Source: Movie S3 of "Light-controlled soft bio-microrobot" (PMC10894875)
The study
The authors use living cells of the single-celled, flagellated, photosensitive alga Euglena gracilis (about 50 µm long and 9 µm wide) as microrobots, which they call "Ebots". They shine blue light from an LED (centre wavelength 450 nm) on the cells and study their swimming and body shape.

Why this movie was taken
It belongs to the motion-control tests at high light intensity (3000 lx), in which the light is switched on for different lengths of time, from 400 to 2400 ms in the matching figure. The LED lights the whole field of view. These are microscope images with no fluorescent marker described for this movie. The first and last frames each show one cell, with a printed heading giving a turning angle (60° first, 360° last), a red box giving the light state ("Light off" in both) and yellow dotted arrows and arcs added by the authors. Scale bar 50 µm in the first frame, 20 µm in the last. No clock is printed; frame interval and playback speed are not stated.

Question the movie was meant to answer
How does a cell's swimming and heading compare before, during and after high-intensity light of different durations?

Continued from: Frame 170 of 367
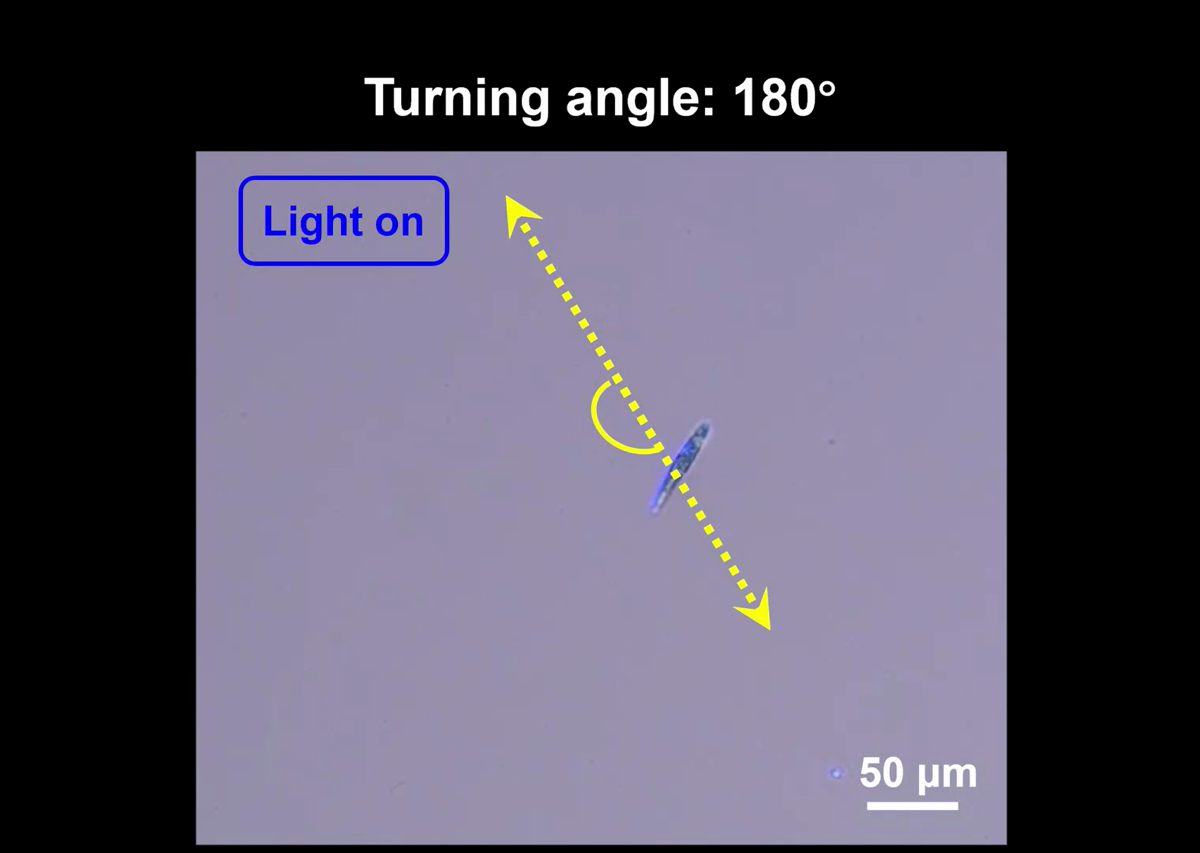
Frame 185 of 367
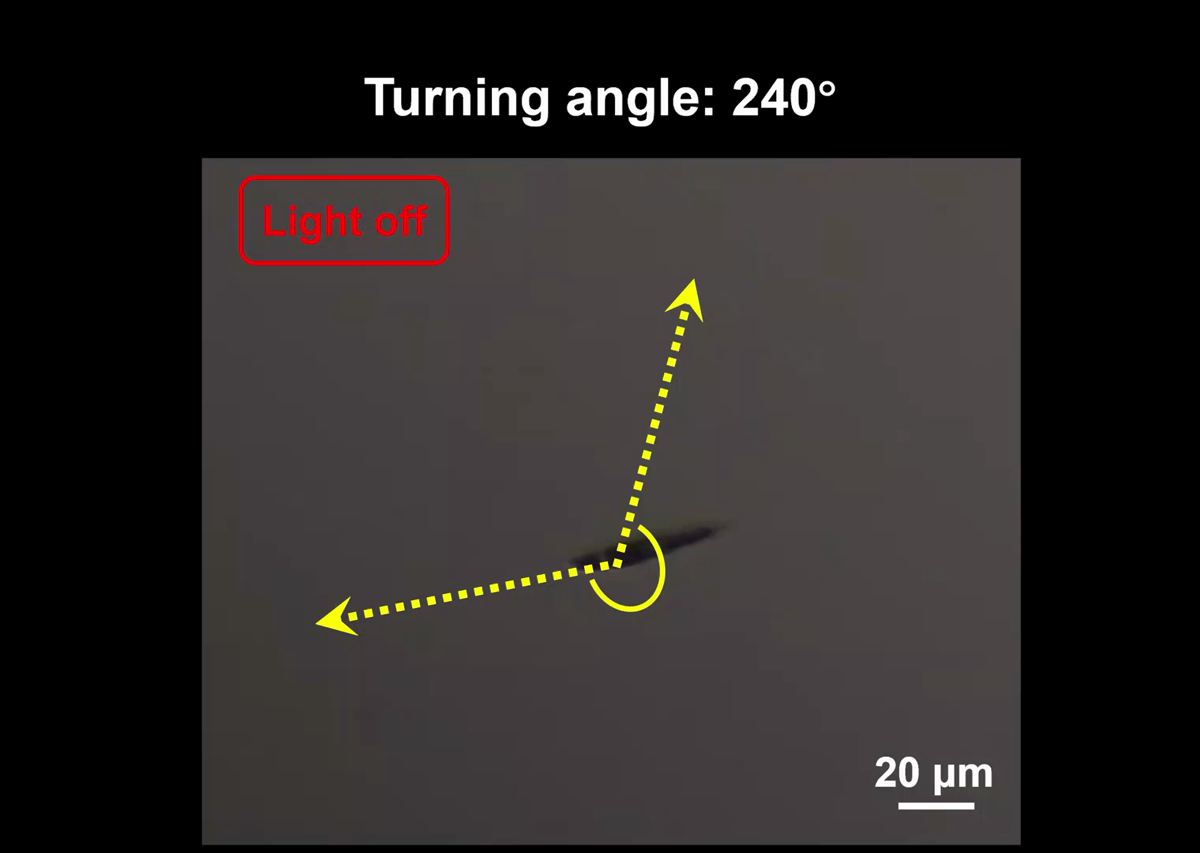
The 180° reversal ends with the cell swimming back along its old line, blunter front leading, so it truly turned around and did not back up. The swing carries on at roughly its earlier rate through light-off: the first dark view is still about 35° short of the return heading, and the cell needs two more frames of darkness to line up and stop rotating. The turning beat therefore outlasts the light briefly. The cell then moves about 35-40 µm along the return arrow, at about 4 µm per frame, a little below its pace before the light. The flagellum has probably resumed its forward beat as cAMP falls. The body stays extended, so recovery needed no visible pellicle reshaping.

The next trial, labelled 240°, opens in the dark at higher magnification, possibly with another cell, about 45 µm long. Its fine tail points away from the left-hand arrow, suggesting that arrow is its starting heading. The same final heading could be reached by a 120° turn the other way, so only the direction of swing will show whether the turn exceeded a reversal.

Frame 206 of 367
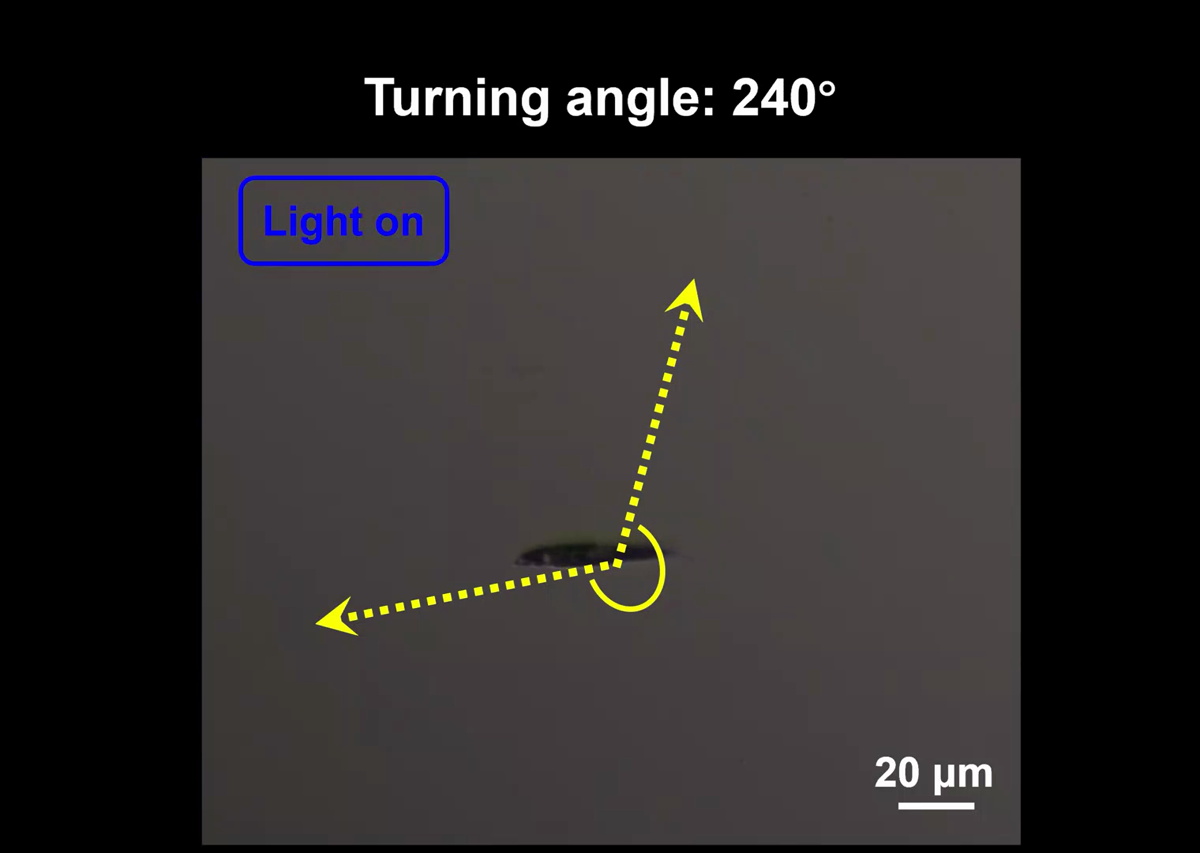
The cell is still in dark-type cruising, with no light response yet. It advances about 14 µm along the left-hand arrow with its blunter end leading and its fine tail trailing, which confirms the heading inferred in the last note. All of this movement follows an initial standstill that is probably an editing hold.

The label has just switched to "on", but the field is not visibly brighter, so the photoactivated cyclase may not yet have received blue light and this view cannot measure a lag.

The cell's axis has tilted by about 10°, no more than the rocking of earlier runs. The tilt also runs opposite to the drawn arc, so it is not the start of the labelled turn. Chloroplasts and clear spots near the front show up differently as the axis tilts, probably because the cell is rolling, though focus could contribute. The body remains a spindle about 45 µm long, with no sign of pellicle contraction.

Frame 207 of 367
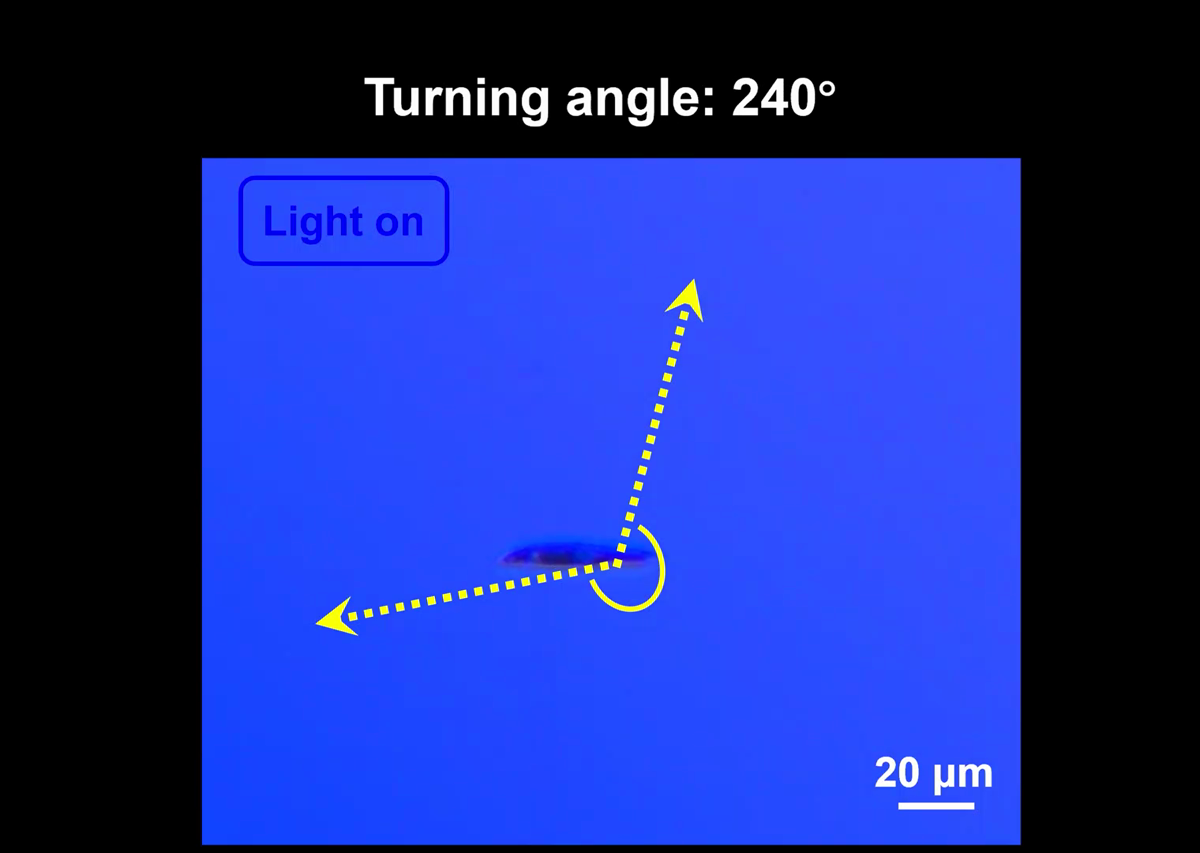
Blue light now visibly reaches this Euglena for the first time in the 240° trial, but the cell is still cruising. Its blunt front moves on about 4 µm along the old course, and its axis stays within a few degrees of the previous view, so neither the turn nor any stop in forward movement has begun. The flagellum is therefore probably still in its forward-pulling beat.

This single frame step supports the view that the earlier "on" label came before effective illumination, so any lag should be counted from about here. The photoactivated cyclase is probably starting to make cAMP, with too little time yet for it to alter the beat.

The body remains a straight spindle, with no rounding up. Its thin tail is harder to see, but that is probably lost contrast under the blue light, not pellicle shortening.

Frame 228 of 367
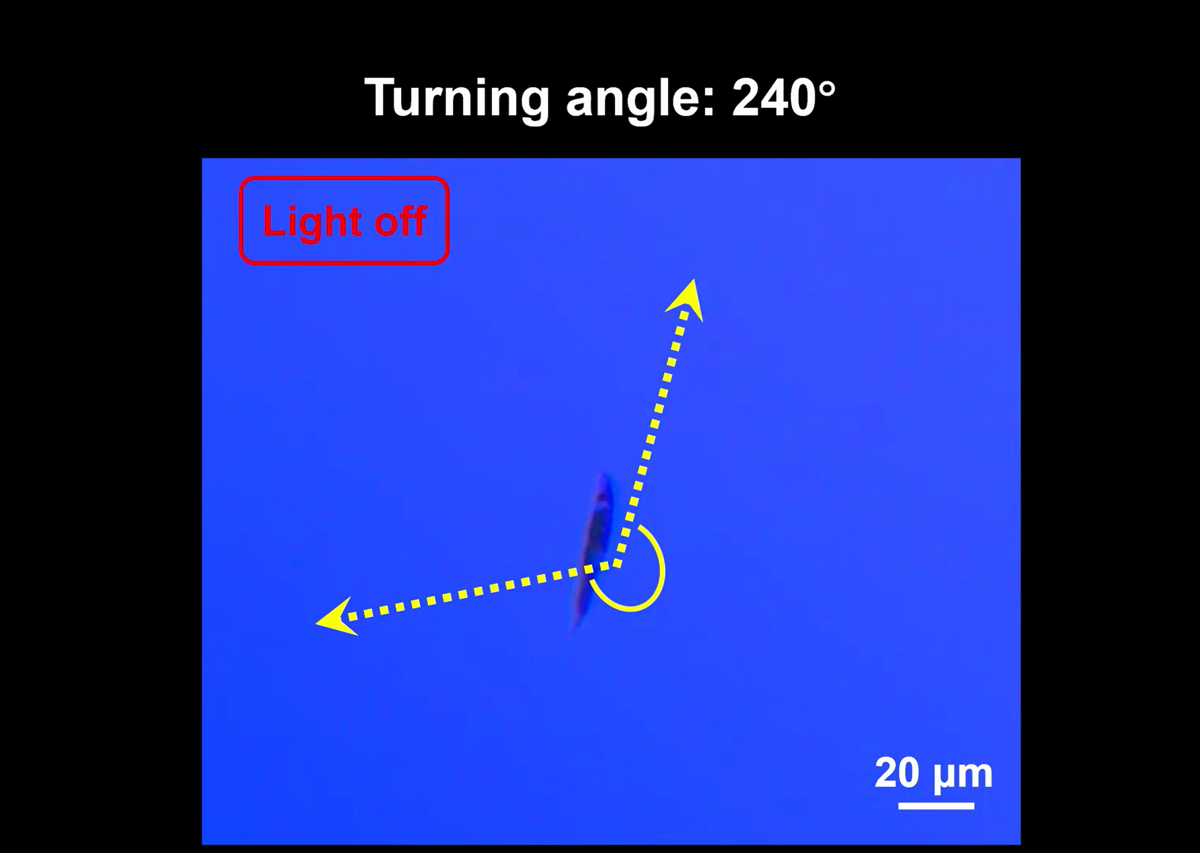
The cell answers sustained blue light by pivoting through more than a reversal. Its blunt front swings one way along the drawn arc, passes the point opposite its old course and reaches about 250° from it, within 10° of the outgoing arrow. This settles the earlier question: it takes the long way round, not the shorter 120° turn. The cell holds its heading for three lit frames, then has turned about 50° two frames later, so any lag is brief.

The body's centre stays within about 10-15 µm, so the flagellum is probably turning the cell rather than pulling it forward, with ongoing cAMP production sustaining that beat. The swing is uneven. Steps of about 12-35° per frame alternate with near-stalls, which could be changes in beat or roll, or uneven playback. Over the last four frames it slows to about 3-5° per frame. The label now reads "off" but the field still looks lit, so this slowing begins under light and darkness cannot explain it.

Midway the spindle briefly looks only about 25-30 µm long, then recovers to about 40 µm. It probably tilted out of the focal plane, though a short pellicle contraction is possible.

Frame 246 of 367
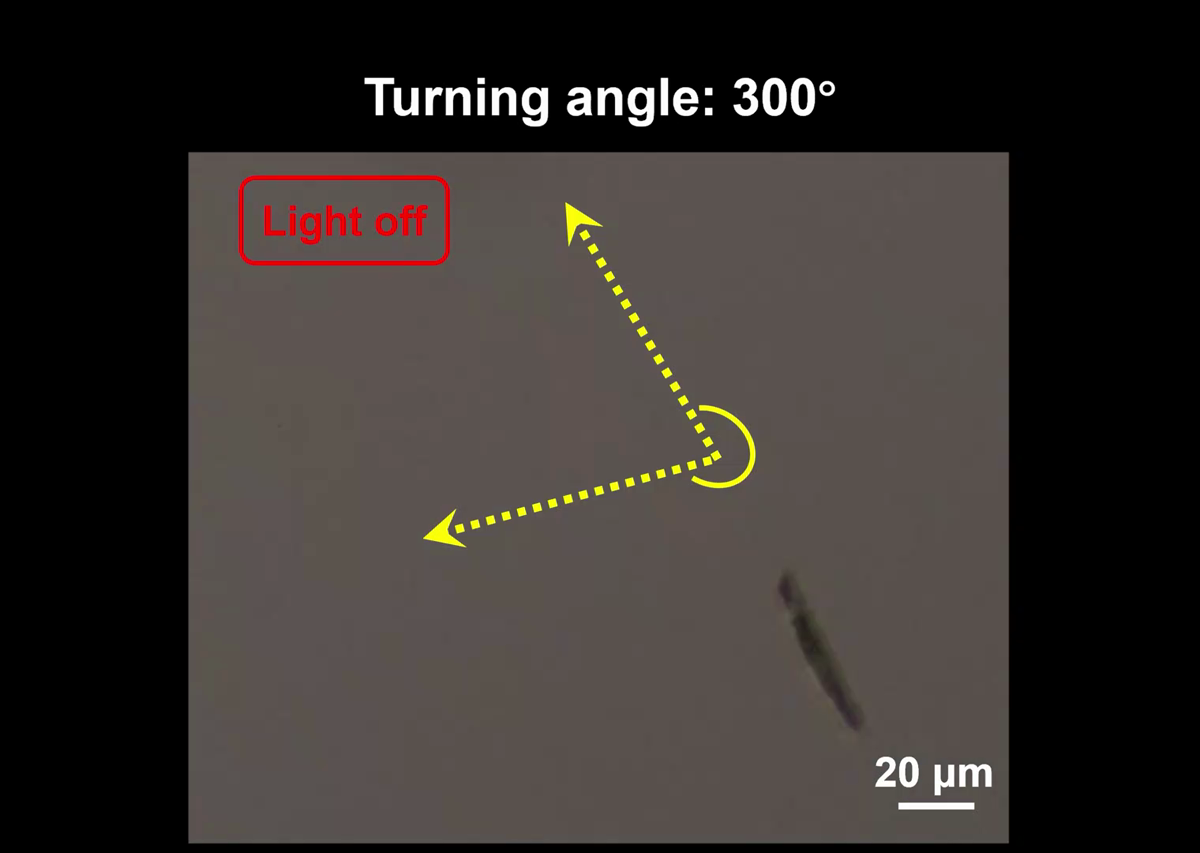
Once the blue light is off, this cell stops its long pivot and slowly moves forward again, without keeping the heading it had under illumination. In the first dark view it still points almost where it did under light. Over the next two frames its front swings back by about 30°, and it then settles 20° or so short of the outgoing arrow. The match at light-off was therefore not its final heading. The swing back is spread over several frames, so it is more likely real than an editing step. The flagellum probably left its turning beat and normal rolling resumed, which would shift the axis, or the cell made a separate light-off response.

The cell then advances only about 10 µm, along a path between its body axis and the arrow, as helical swimming allows. It gains under 1 µm in most frames, against about 2 µm just before the light, so thrust may still be recovering, unless playback differs. Other Euglena cells freeze briefly when strong blue light ends (PMC5325543), which could also explain the slow restart. It remains a spindle.

The 300° trial opens in the dark with a cell about 45 µm long, possibly another individual. It lies on the backward extension of the upper arrow, with a pale gap near the end facing it, like the previous cell's front, so it will probably approach along that line.

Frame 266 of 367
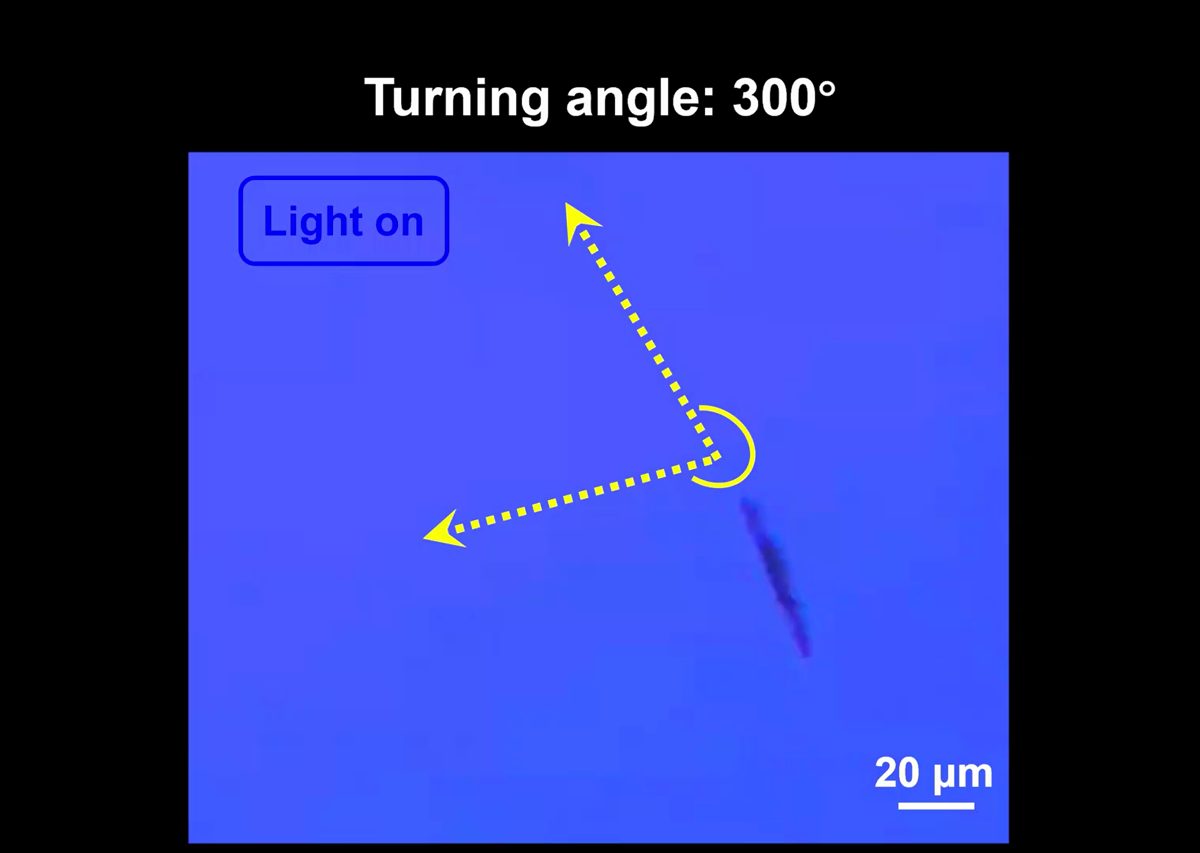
The cell is still cruising as blue light reaches its photosensor for the first time in this trial. It leads with the end nearest the pale gap, confirming the predicted polarity. After an initial standstill, probably an editing hold, it moves about 22 µm roughly along the upper arrow. It gains about 5 µm per frame in the dark and about 4 µm in the step into the light, so it has not visibly slowed.

Its axis tilts by about 7° in the drawn arc's direction over the last four frames. Most of this comes before the field is lit and is within normal rocking, so it cannot count as the start of the turn. The flagellum is therefore probably still in its forward-pulling beat, while the photoactivated cyclase begins making cAMP. This is the first lit frame, so it is too early to show a lag.

The body remains a spindle about 45 µm long, without pellicle contraction. The pale gap is harder to see, probably from contrast lost under blue light, though rolling could contribute. A shorter turn of about 75° the other way would reach the same heading, so swing direction will be decisive.

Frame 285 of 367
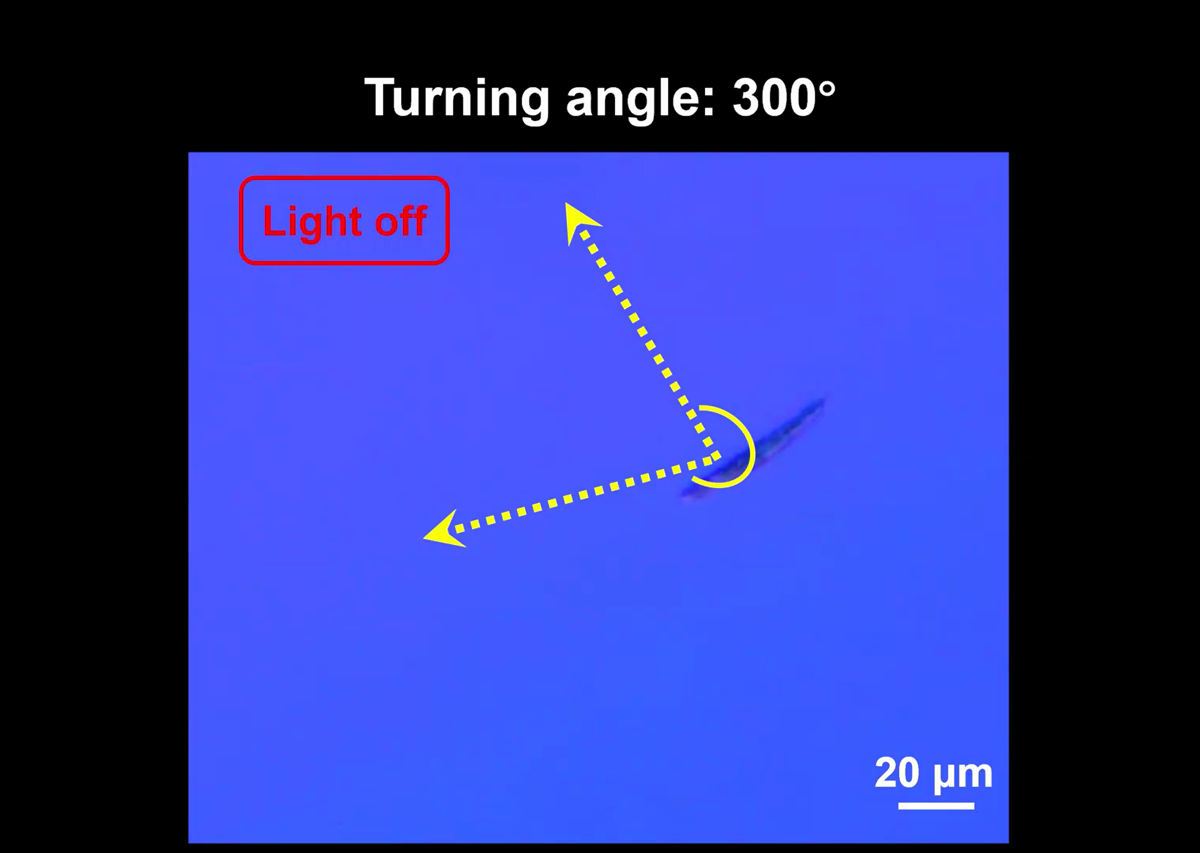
The cell answers the sustained blue light by swinging through a tight loop, most of the way to its labelled turn, in two bursts. It first swims on for about 25 µm, so the lag looks longer than in the 240° trial. Its front then swings roughly 60° in three frames along the drawn arc. About 80° into the turn it nearly stops for about three frames, neither rotating nor advancing much, although the light stays on. The turn then resumes at about 25-50° per frame. If it keeps turning that way, it is now about 265° from its incoming course, some 20° short of the outgoing arrow.

As the turn resumes, the front blurs and the body appears only about 25-30 µm long, before it recovers to about 45 µm. As in the 240° trial, it probably tilted out of the focal plane, but a brief pellicle contraction is possible. A small final shift of the body toward the outgoing side favours the long way round, though which end leads is not yet certain.

Ongoing cAMP production probably sustains the turning beat. The stall shows that the rotation is not constant under constant light, unless playback was uneven. The label reads "off" but the field still looks lit, so this interval cannot show a response to darkness.

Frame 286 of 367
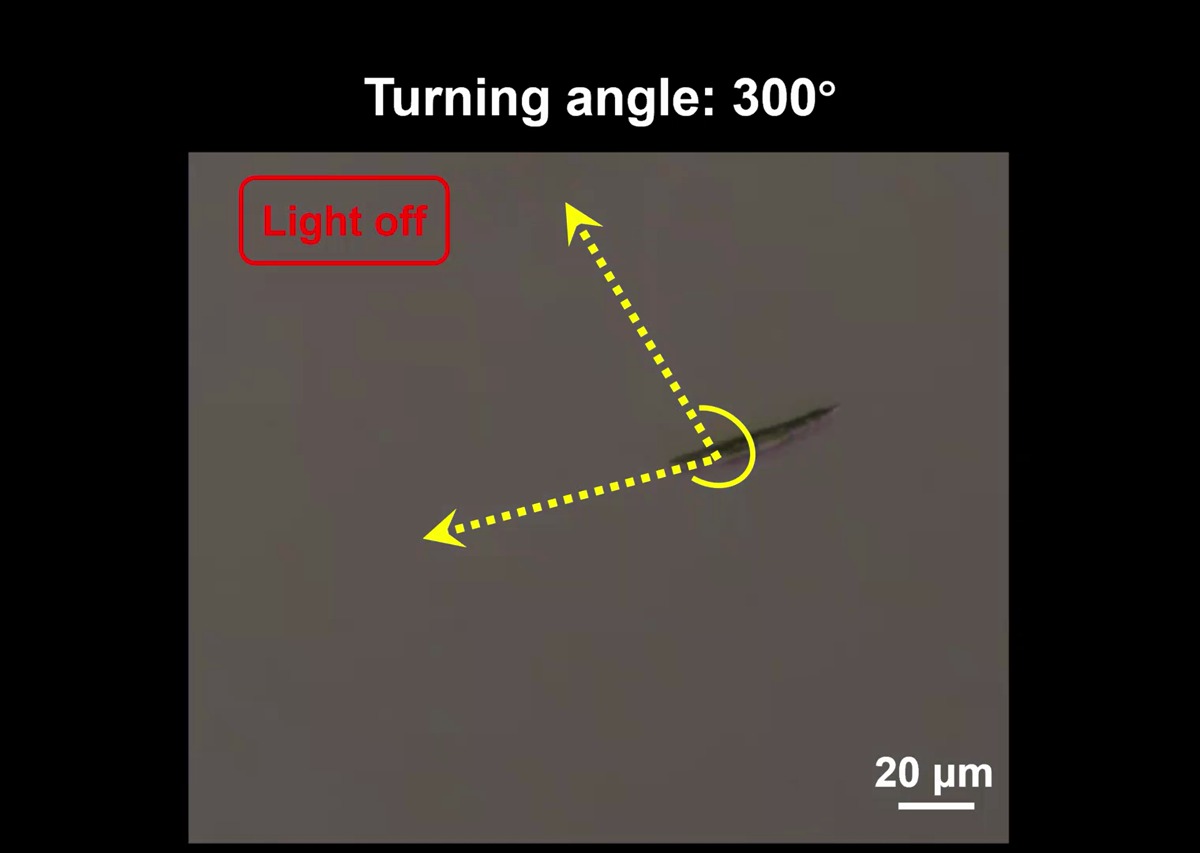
The cell completes its pivot just as the blue light goes off, lining up with its outgoing course. Its axis swings about 16° further along the drawn arc, to within a few degrees of the outgoing arrow. Taking the long way round, that makes about 285°, a little under the labelled 300°. The end toward the outgoing side sweeps roughly 10 µm and the opposite end only about 4 µm, as expected if a flagellum at the leading end drives the turn. This supports the polarity left uncertain before, though contrast at the tips is poor.

The body's centre shifts only about 4 µm, mostly sideways, so forward cruising has not resumed. Unlike the 240° cell, this one does not swing back at light-off. The flagellum probably kept its turning beat through most of this step, with leftover cAMP perhaps carrying it briefly into darkness, but a single step cannot separate the two. The spindle stays about 45-47 µm long, without pellicle contraction.

